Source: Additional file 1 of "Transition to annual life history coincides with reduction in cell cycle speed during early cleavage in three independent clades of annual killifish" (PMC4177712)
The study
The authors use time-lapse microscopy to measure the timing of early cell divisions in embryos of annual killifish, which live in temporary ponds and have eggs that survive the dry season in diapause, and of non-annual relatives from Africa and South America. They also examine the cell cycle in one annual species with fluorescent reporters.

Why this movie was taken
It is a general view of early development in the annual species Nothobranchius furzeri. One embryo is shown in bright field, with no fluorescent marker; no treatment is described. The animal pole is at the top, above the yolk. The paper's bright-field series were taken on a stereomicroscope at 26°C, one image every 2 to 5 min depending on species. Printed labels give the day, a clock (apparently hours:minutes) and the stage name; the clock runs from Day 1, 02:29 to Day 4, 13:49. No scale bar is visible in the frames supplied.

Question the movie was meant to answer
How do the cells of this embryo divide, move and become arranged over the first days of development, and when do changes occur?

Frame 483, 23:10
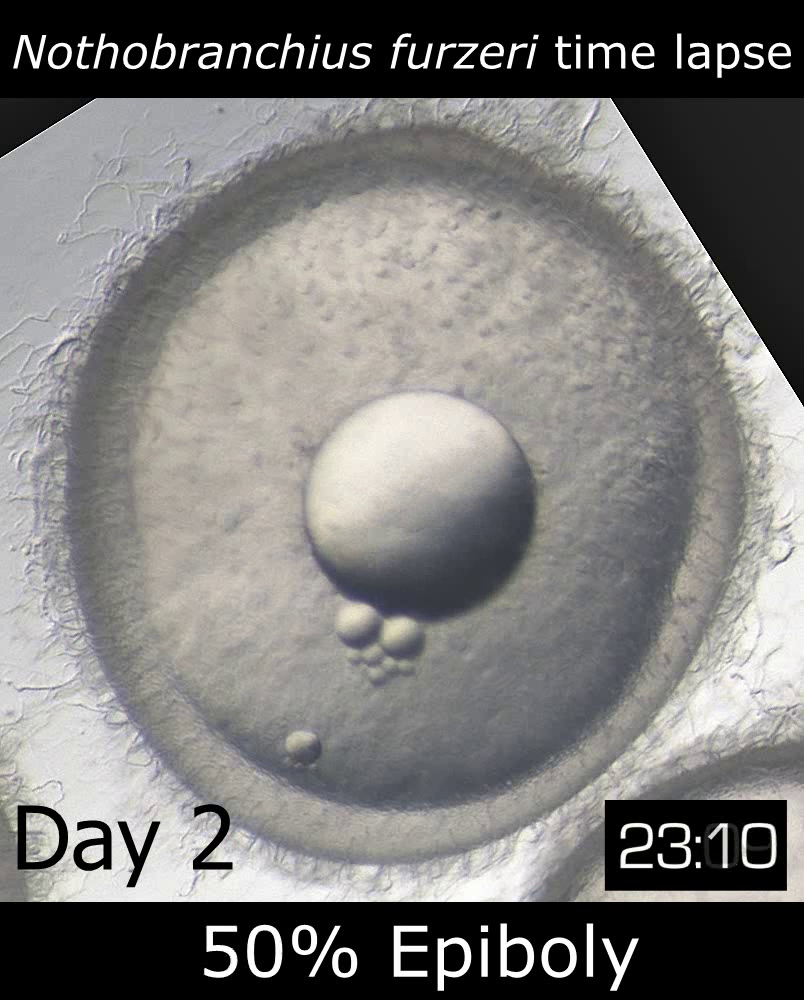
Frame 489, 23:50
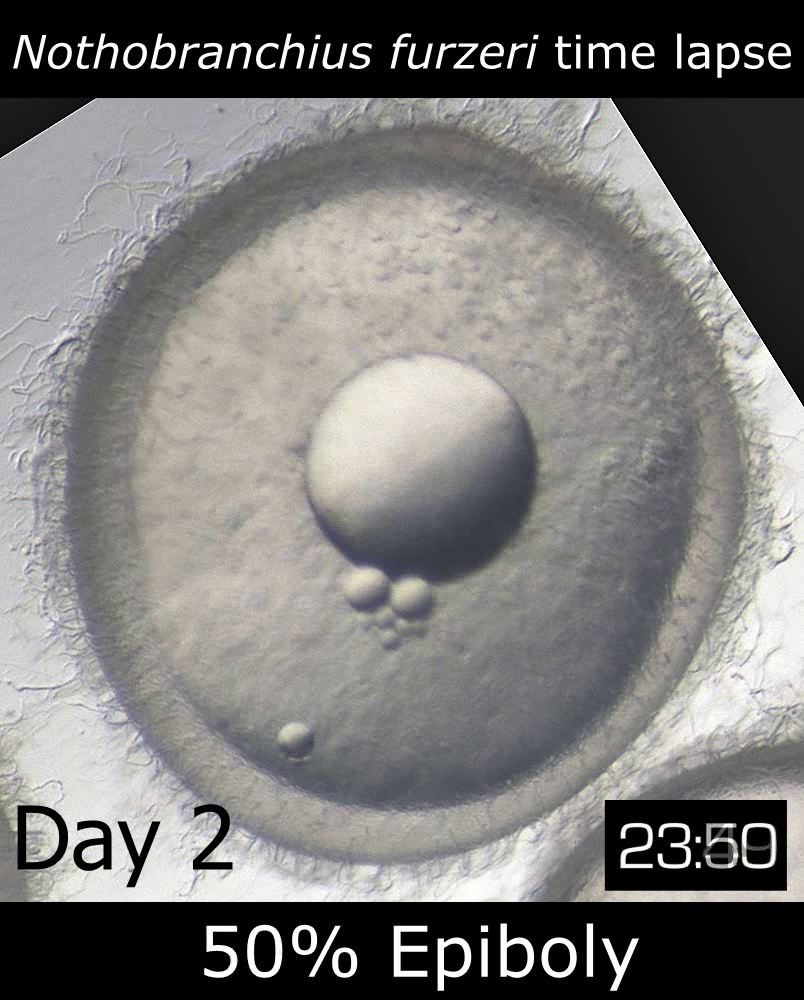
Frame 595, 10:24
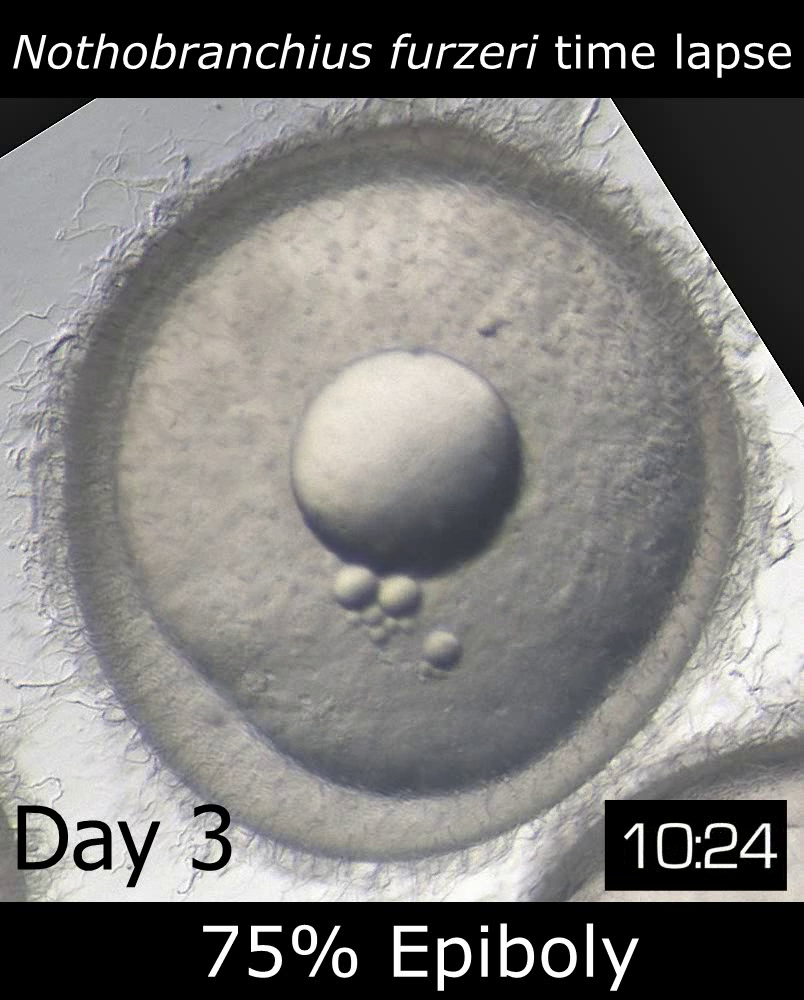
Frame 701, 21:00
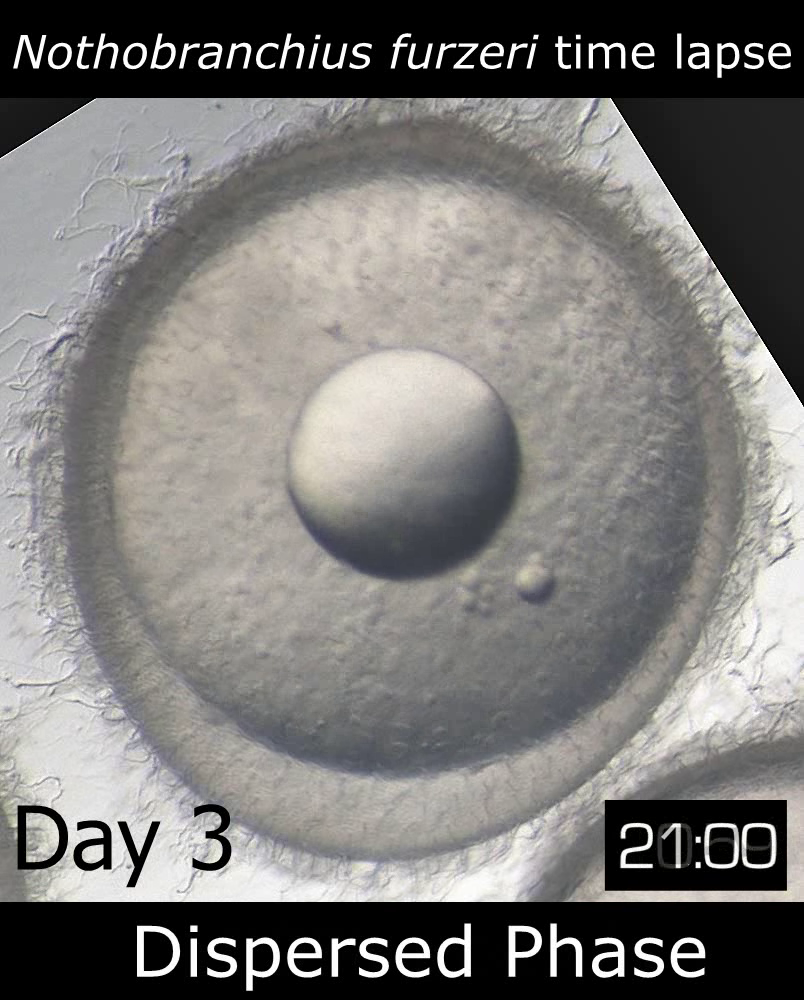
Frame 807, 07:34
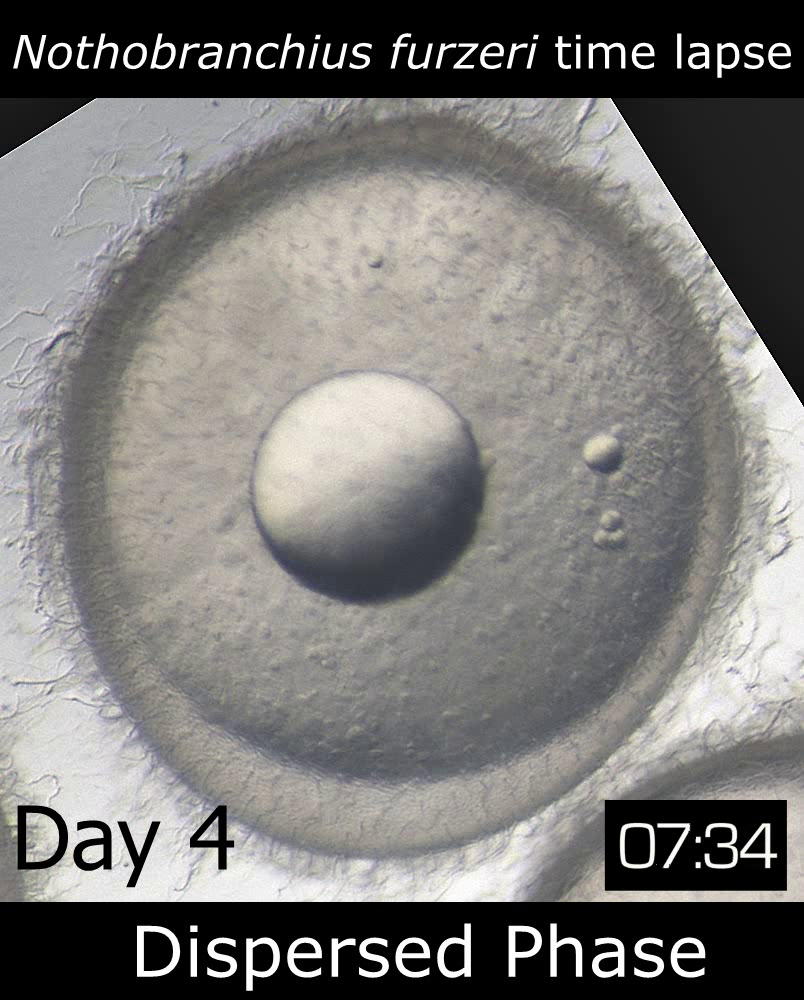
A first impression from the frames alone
Two droplets in contact for many hours fuse close together in time as the margin nears the vegetal pole. Seen: two medium droplets rest against the largest one, unfused, from at least Day 2 23:10 through Day 3 13:49. Both are gone by 16:09, with separate losses noted near 15:09-15:34 and 15:49-16:09. The corner in the yolk flank, probably the margin, nears the vegetal pole in the same period. Inference: compression or flow as the margin tightens could squeeze out the film between droplets, so fusion might report yolk mechanics. With two events, chance is a strong alternative.

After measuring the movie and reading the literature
Yolk oil droplets merge as epiboly ends
In one killifish egg, two small oil droplets that had rested against the largest droplet for most of a day merged into it about half an hour apart as the spreading cell sheet was closing, but six of the eight mergers counted happened 20 to 45 hours earlier, so this film gives no good evidence that closure caused them.

A killifish egg carries oil droplets in its yolk. In this embryo two equal droplets rest beneath the largest one through much of epiboly, the spreading of the cell sheet over the yolk. The first reader saw both vanish close together late in epiboly and asked whether closure of the sheet forced them to fuse. That question needs many embryos, or embryos with epiboly blocked. The paper offers neither, and its two other movies stop before this stage, so cause remains untested.

The observation holds. The right droplet is lost between frames 645 and 647 and the left between 651 and 653, about 0.6 h apart. They fused with the big droplet: its radius rises from 117.29 to 117.96 px, seemingly in two steps, matching two droplets of about 24 px radius. The same fit recovers a visible earlier fusion, where the gain implies a donor of 61 px and the donor measures 61 px. Earlier drift makes the separate steps less certain than the total. Contact in projection lasted at least 16 h by tracking, about 25 h by eye. The margin was closing, and the lower outline was most indented at this time.

The causal reading is not supported. Of eight mergers counted by eye, six fell 20 to 45 h before the 100% epiboly label was on screen, and two of those form a nearly equal pair, 0.8 h apart, at 50% epiboly. Random placement of eight events yields a gap of six frames or less in 34% of trials, and two or more events in the closing window in 9.6%. Before fusion there was no sustained squeeze and the big droplet moved normally. Another small droplet touched the big one in projection in the same hour and later, without fusing, although depth is unknown.

Some measurements favour closure. Taken alone, the two droplets' coincidence has P = 0.014 to 0.025, chosen after the fact. Both losses fall in the outline trough. Contact distances shortened by about 4 px shortly before, within their earlier spread. I therefore put ordinary irregular coalescence at about 75%, with closure mechanics and one fusion provoking the next at about 12% each.

The source paper is about division timing and does not mention droplets; Figures 2 to 7 contain no late brightfield stage. Searches of titles and abstracts found no report of fusion timed to closure, but classical staging papers were not retrieved. What remains is a list of merger times in one embryo.

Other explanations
1. Closure mechanics (the first reader's inference): tightening compresses or stirs the yolk. For: both losses fall in the outline trough, P = 0.014 post hoc, and distances shorten about 4 px at 635-643. Against: 6 of 8 mergers were 20-45 h earlier, distances stay within the earlier spread, motion is normal, a droplet in projected contact did not fuse, and later larger excursions of the big droplet brought no visible fusion. About 12%; untested, not excluded.
2. The first fusion triggers its neighbour. For: two close pairs, 470/478 and 646/652. Against: the left droplet stayed 131.7-135.3 px from the big one for about 0.5 h after the right one went. About 12%; untested.
3. Focus, drift or editing: the big droplet gains the matching volume and the droplets never return. Under 1%.
4. The two droplets fused with each other: the left keeps its size and the big droplet grows. Under 1%.

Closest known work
Nearest opened: PMC4177712, the source: same embryo, same droplets visible, but neither fusion nor its timing reported. 
PMC10959951 (passages opened): hake oil drop; same topic of oil and yolk during development, but about adhesion of a single oil drop to a covering layer, not coalescence. 
PMC6842169 (opened, word search): killifish FUCCI; no mention of droplet, lipid or oil. 
PMC3907431 (passages opened): mangrove killifish epiboly delay under Bmp inhibition; no droplet fusion in the passages returned. 
PMC8585776, PMC12912265 (abstracts only): yolk tension and actomyosin in zebrafish epiboly; mechanics without oil droplets. 
Coalescence of oil droplets in such eggs is general knowledge that I did not verify in an opened paper. What is left as new is small: one embryo's list of merger times, with no supported link to closure.

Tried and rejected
First radius fits were too coarse or too noisy; an initial run and a step scan returned nothing; the full-circle fit then worked with a positive control. Sustained squeeze before fusion: not found, only a 4 px shortening within the earlier spread. Stirring: not found. Tracker values for the right droplet after 645 and the left after 651 are noise and unused. Margin on the near face could not be located reliably late on. Outline traces at 130-140 deg jump edges and were not used. Any pair within 56 frames is uninformative (P = 0.99). Repeat in other movies: stage not covered. Merger list is by eye, excludes tiny satellites, and may be incomplete.

